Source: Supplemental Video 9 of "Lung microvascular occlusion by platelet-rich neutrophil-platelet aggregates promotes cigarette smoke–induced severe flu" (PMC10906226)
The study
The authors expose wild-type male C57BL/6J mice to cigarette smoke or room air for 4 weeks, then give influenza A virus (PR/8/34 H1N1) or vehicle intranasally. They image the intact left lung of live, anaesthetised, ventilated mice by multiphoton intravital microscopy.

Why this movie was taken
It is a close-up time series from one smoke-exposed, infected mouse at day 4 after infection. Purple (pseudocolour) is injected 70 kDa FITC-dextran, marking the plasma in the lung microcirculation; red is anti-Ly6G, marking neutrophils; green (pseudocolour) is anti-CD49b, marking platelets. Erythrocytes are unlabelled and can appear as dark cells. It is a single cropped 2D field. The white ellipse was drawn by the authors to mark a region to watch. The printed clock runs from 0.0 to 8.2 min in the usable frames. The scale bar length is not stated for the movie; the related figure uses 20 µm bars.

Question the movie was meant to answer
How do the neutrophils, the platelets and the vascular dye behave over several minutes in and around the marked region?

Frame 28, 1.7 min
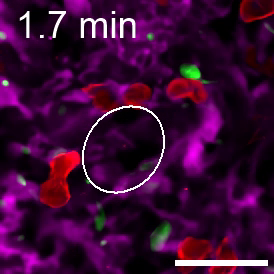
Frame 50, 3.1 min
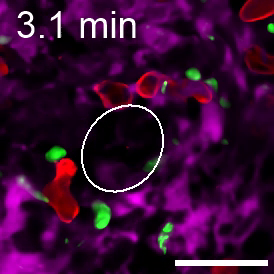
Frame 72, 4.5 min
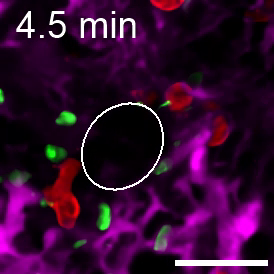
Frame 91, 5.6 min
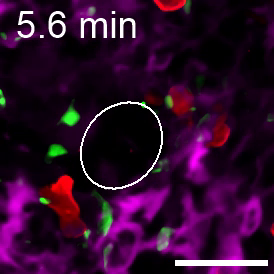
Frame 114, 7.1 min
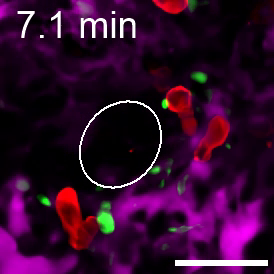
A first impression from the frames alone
Plasma dye empties from one capillary domain while the neighbouring domain fills. Seen: the region's faint dextran mesh fades after about 2.1 min. Its upper part is nearly empty by 3 min and the last lower patch is gone by 7 min. Vessels at lower right begin to fill with dextran at about 2.3 min and keep brightening. Opposite changes in adjacent tissue cannot come from bleaching or dye clearance alone. Inference: flow is rerouted between neighbouring capillary groups, by plugging on one side, reopening on the other, or plasma skimming into vessels with few erythrocytes. The background does not say which. A slow tilt or depth drift of the field could still contribute.

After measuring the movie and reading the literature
Lung capillary dye empties here, fills next door
In one recording from one smoke-exposed, flu-infected mouse, blood plasma dye faded from one patch of tiny lung vessels while it rose in the patch next to it within about a minute, a local change that loss of focus alone explains poorly, although blood flow itself was not measured.

Untested first: blood flow was not measured. The file has no z-stack, labelled erythrocytes or endothelial marker, and this is one event in one mouse.

Lung capillaries form a dense net of parallel paths, so blocking one path should push blood into others. The movie shows a change of that kind in plasma dye.

The observation holds. The field moves in a cycle of about four frames, so I compared frames at the same point of the cycle. In 4 of 4 phases dextran in the marked region falls six- to eight-fold, the tissue to its upper left falls 2.6- to 3.7-fold, and the lower-right vessels more than double. All pass half-way between 2.4 and 2.9 min. The lower right then holds a plateau instead of rising further. Loss is larger than gain over the field (28% of area against 12%), and a late loss at lower left has no partner, so this is not a balanced exchange.

Focus drift is the serious rival. A platelet clump left of the region keeps the brightness pattern of each phase while dextran in the same small box falls three- to five-fold. Across frames 32-39 the dye picture changes more than the cell picture. Against me, a second platelet clump dims in mid-movie, and at frames 17 and 52 the cells change as well, so some depth change did occur. I put drift as the main cause at about 15%.

Rerouting is a fair but incomplete reading. A neutrophil leaves the lower right by about frame 32 and dye rises a few frames later. Yet dye in that box was higher while the cell was still there than just after it began to move, so the link is timing only. Frame-to-frame variation falls as the area fills, but it falls in other bright areas too and says little about flow.

The same measure found no such change in 0 of 3 other time series (Videos 2, 7, 8), all shorter.

The source paper reports the loss inside the ellipse as occlusion by a neutrophil-platelet aggregate at 9 min. I found no mention of the filling neighbour. The loss is half complete before 3 min and wider than the ellipse. Capillary recruitment and neutrophils that impede lung flow are known. What remains new is a single paired event: a caution that a dark patch can be one side of a local shift. Fast z-stacks with labelled erythrocytes would settle it.

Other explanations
1. Depth drift or tilt as main cause, about 15%. For: signal depends strongly on motion phase; the ellipse moves about 8 px and lower-left registration wanders up to 7 px; the upper-left platelet clump dims in mid-movie; no z-stack. Against: the left platelet clump keeps its phase pattern while dye in the same box falls three- to five-fold; the cell picture changes less than the dye across f32-39.
2. Bleaching, clearance or display scaling as sole cause, about 1%. Against: opposite local changes. Whole-field mean did fall (about 43 to 35), so a small global loss may add.
3. Inflation of an air space that squeezes the emptied side, about 10% as main cause. For: the emptied region is round and black like the air spaces in Figure 5. Against: does not by itself fill the neighbour, though it could divert blood there. Not tested.
4. Dye leaked into air spaces on the filled side, about 10%. For: late bright patches are nearly static; the paper describes leak as purple islands. Against: branching outline and dark cell-sized holes. Not tested.
5. Plasma skimming or pooling without through-flow: one version of the best explanation; not separable here.
6. Volume exclusion by neutrophils: contributes in the lower right; cannot explain the wide upper-left loss, where red is low.
The remaining few per cent: mixtures or causes not considered.

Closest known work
Nearest opened: PMC10906226 (source, read in passages). Same: this movie, dye loss in the ellipse. Left over: the paired rise next door, the wider extent and the earlier timing of the loss.
PMC12077900 (opened in passages): mouse lung intravital imaging after kidney injury; intravascular neutrophil trains reduce capillary flow, supported by immobile beads. Same: neutrophils impede lung capillary flow. Differs: no paired filling in the passages read.
PMC7145899 (opened in passages): review; capillary recruitment and derecruitment seen by lung intravital microscopy is established. Its reference list names Baumgartner 2003, 'Heterogeneous capillary recruitment among adjoining alveoli' (title only, not opened). It summarises Park 2019 on neutrophil retention and dead space in septic lung. Same: capillary units can gain or lose perfusion. Differs: no within-minutes paired emptying and filling in infected lung in what was read.
PMC12340613, PMC10495839 (search abstracts only, not opened): brief capillary stalls in brain. Same: transient on/off flow. Differs: organ, no opposing neighbours.

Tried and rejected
Regional boxes in a check and landmark boxes in checks used y coordinates about 19 px too low (title strip of the sheet not subtracted); redone in checks. A check failed on a library argument. Depth drift as the full explanation: tested and judged unlikely, not excluded. Repeating see-saw: tested, not found (-0.22). The f17 and f52 steps were not used as evidence, because cell similarity fell there too. Stasis from falling frame-to-frame variation: not specific to the filled area, so not claimed. Ten literature searches gave no direct match for paired emptying and filling of neighbouring lung capillaries; this is a limited search of open papers.

